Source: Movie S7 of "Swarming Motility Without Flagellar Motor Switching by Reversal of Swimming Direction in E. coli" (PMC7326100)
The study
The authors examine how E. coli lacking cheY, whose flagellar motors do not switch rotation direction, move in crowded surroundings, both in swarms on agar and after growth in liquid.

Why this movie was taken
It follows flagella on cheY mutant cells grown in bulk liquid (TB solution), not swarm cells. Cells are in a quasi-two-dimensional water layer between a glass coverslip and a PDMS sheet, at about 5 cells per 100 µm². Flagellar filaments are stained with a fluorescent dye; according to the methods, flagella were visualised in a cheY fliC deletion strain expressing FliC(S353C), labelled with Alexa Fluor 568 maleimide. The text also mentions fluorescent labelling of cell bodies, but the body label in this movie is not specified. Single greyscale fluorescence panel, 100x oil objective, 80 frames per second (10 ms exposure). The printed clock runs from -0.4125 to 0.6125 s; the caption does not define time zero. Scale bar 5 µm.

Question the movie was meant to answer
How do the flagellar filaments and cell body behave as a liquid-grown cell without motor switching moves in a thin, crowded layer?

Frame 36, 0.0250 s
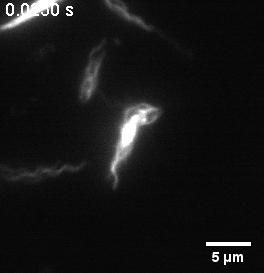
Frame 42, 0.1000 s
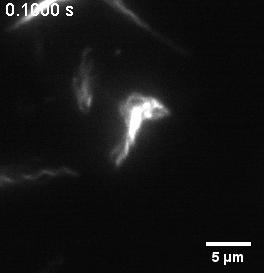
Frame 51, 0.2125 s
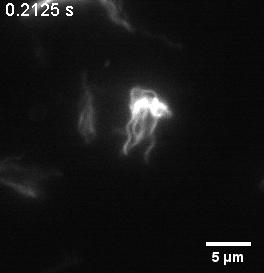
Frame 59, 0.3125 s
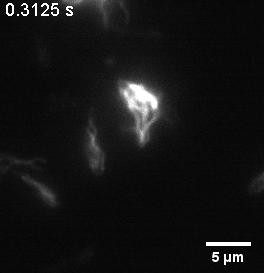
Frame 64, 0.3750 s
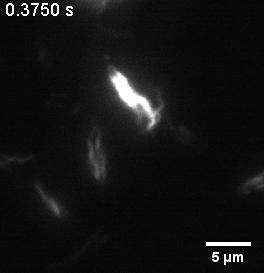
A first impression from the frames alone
A second cell slows and then opens its bundle, contradicting the notes' claim that bundle loss was particular to the brightest cell. Seen: the upper cell's tail tip advances steadily until about frame 38, then creeps only roughly 1 µm up to about frame 52. After that its smooth bundle becomes wavy (frame 50) and opens into a distinct loop with a faint tail still extending beyond it (frames 54-61). The notes followed this cell only while its bundle was compact. Inference: this is an independent example of the same order, slowing first and unbundling 0.1 s or more later. The very bright fifth cell runs along the same edge toward this cell just before, so an off-field collision is a plausible trigger. If so, mechanical unbundling in liquid-grown cells is common at this density rather than a single rare event.

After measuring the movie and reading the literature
A second stalled bacterium also loses its bundle
In the same movie as the featured cell, one more bacterium that cannot reverse its motors stops advancing, its flagellar bundle starts to swing within about a tenth of a second, and the bundle then splits; this is one extra example of the jam-then-unbundle behaviour the paper already describes.

E. coli swims by pushing with a bundle of rotating flagella. In the cheY mutant the motors do not switch, so a bundle that comes apart must be opened some other way. The paper's answer is jamming: the cell is stopped, the bundle becomes unstable, rolls round and re-forms. The first reader noticed a second cell, at the top of Movie S7, that seems to do the same.

What cannot be tested comes first. The head of this cell left the field by about frame 26. Whether the body was blocked, what blocked it, whether the body or only the flagella turned, and whether a reversal followed are all unseen.

What can be seen, in one cell, supports the observation. The tail tip advances at about 23 um/s, then slows to 3.4 um/s over frames 38-47, with a minimum of 1.6 um/s against no earlier window below 18.6 um/s. The junction between bright bundle and faint tail stops in the same frames but moves again a few frames sooner. Another cell keeps moving, so the stage did not cause it. The bundle begins to sweep at frame 42-43.5, about 0.05-0.07 s after the stall, turning clockwise on screen while the tail flattens. At three image rows a two-strand split of at least 1.4 um appears in none of frames 26-52 and in every frame from 53-54 to 61, about 0.19 s after the stall. Running cells also carry a loose basket around the body, so earlier hints near the edge were not counted.

The wider interpretation is half supported. Stalling before opening holds for this cell's filaments. The bright fifth cell is a fair suspect: the paths converge just off field and its edge crossing plateaus over similar frames, but contact was not recorded. One clear extra cell does not make such events common; the left-edge cell is ambiguous. In the other movies opening is seen in swarmer cells of two of three, but the order was resolved in none, and in S5 the shape began to open before the speed minimum.

On novelty, the paper states this sequence as its general mechanism and mentions several liquid-grown examples; Figure 5C crops to the brightest cell. Disassembly of a stopped cell's bundle was also described in B. subtilis in mucus, where buckling was proposed. The kink here would suit buckling as well as surface rolling, and nothing in the movie separates them. What remains is one sound extra example with rough delays.

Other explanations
1. Normal loose basket around the body coming into view (about 0.1). For: splits up to 1.4 um during the run near the edge. Against: 0 such splits at rows 12-20 in frames 26-52, then continuous to frame 61, with bundle sweep and kink. 2. Loop belongs to another cell (about 0.05). Against: strand branches continuously in the kymograph; tail remains attached in frames 53-59. 3. Free turn or tilt out of plane with the body not blocked (about 0.1). For: the body is unseen; the tail fades by frames 60-63. Against: both markers nearly stop first. 4. Motor switching: not expected with cheY deleted (established knowledge); filament shape and handedness were not measured. 5. Compression buckling in place of surface rolling as the opening mechanism: undecided; no test separates them here.

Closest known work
Nearest: PMC7326100, the source (opened): same strain, movie and sequence; left as new are only one uncropped extra cell and its rough delays. PMC6609767 (opened): B. subtilis in mucus, body suddenly stopped, bundle disassembles and re-forms in 0.6 +/- 0.3 s, buckling proposed; differs in species, medium and a run-and-tumble strain for flagellar imaging. PMC5703839 (opened, passages): filaments flip in agar dead ends by CCW-CW switching; differs because switching is needed. PMC11623706 (opened, passages): immobile isolated swarmer cells have open bundles, cause and effect undecided. PMC3747275 (abstract only): simulated unbundling from torque mismatch. Turner et al. 2010, cited by the source, was not found in the searchable set.

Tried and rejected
My first delay of 0.12 s to bundle turning came from a coarse angle fit and is withdrawn; the row-by-row fit puts the onset at frames 42-43.5. Polar-ring strand counting picked up neighbouring objects, so it is not relied on. The fifth-cell axis kymograph is contaminated by the printed clock. Automatic tip finder failed in frames 1-5 and 62-64. Blob speed and solidity were too coarse to date opening in the brightest cell, S4 and S5. The left-edge cell in frames 43-57 may be two cells and was not counted.

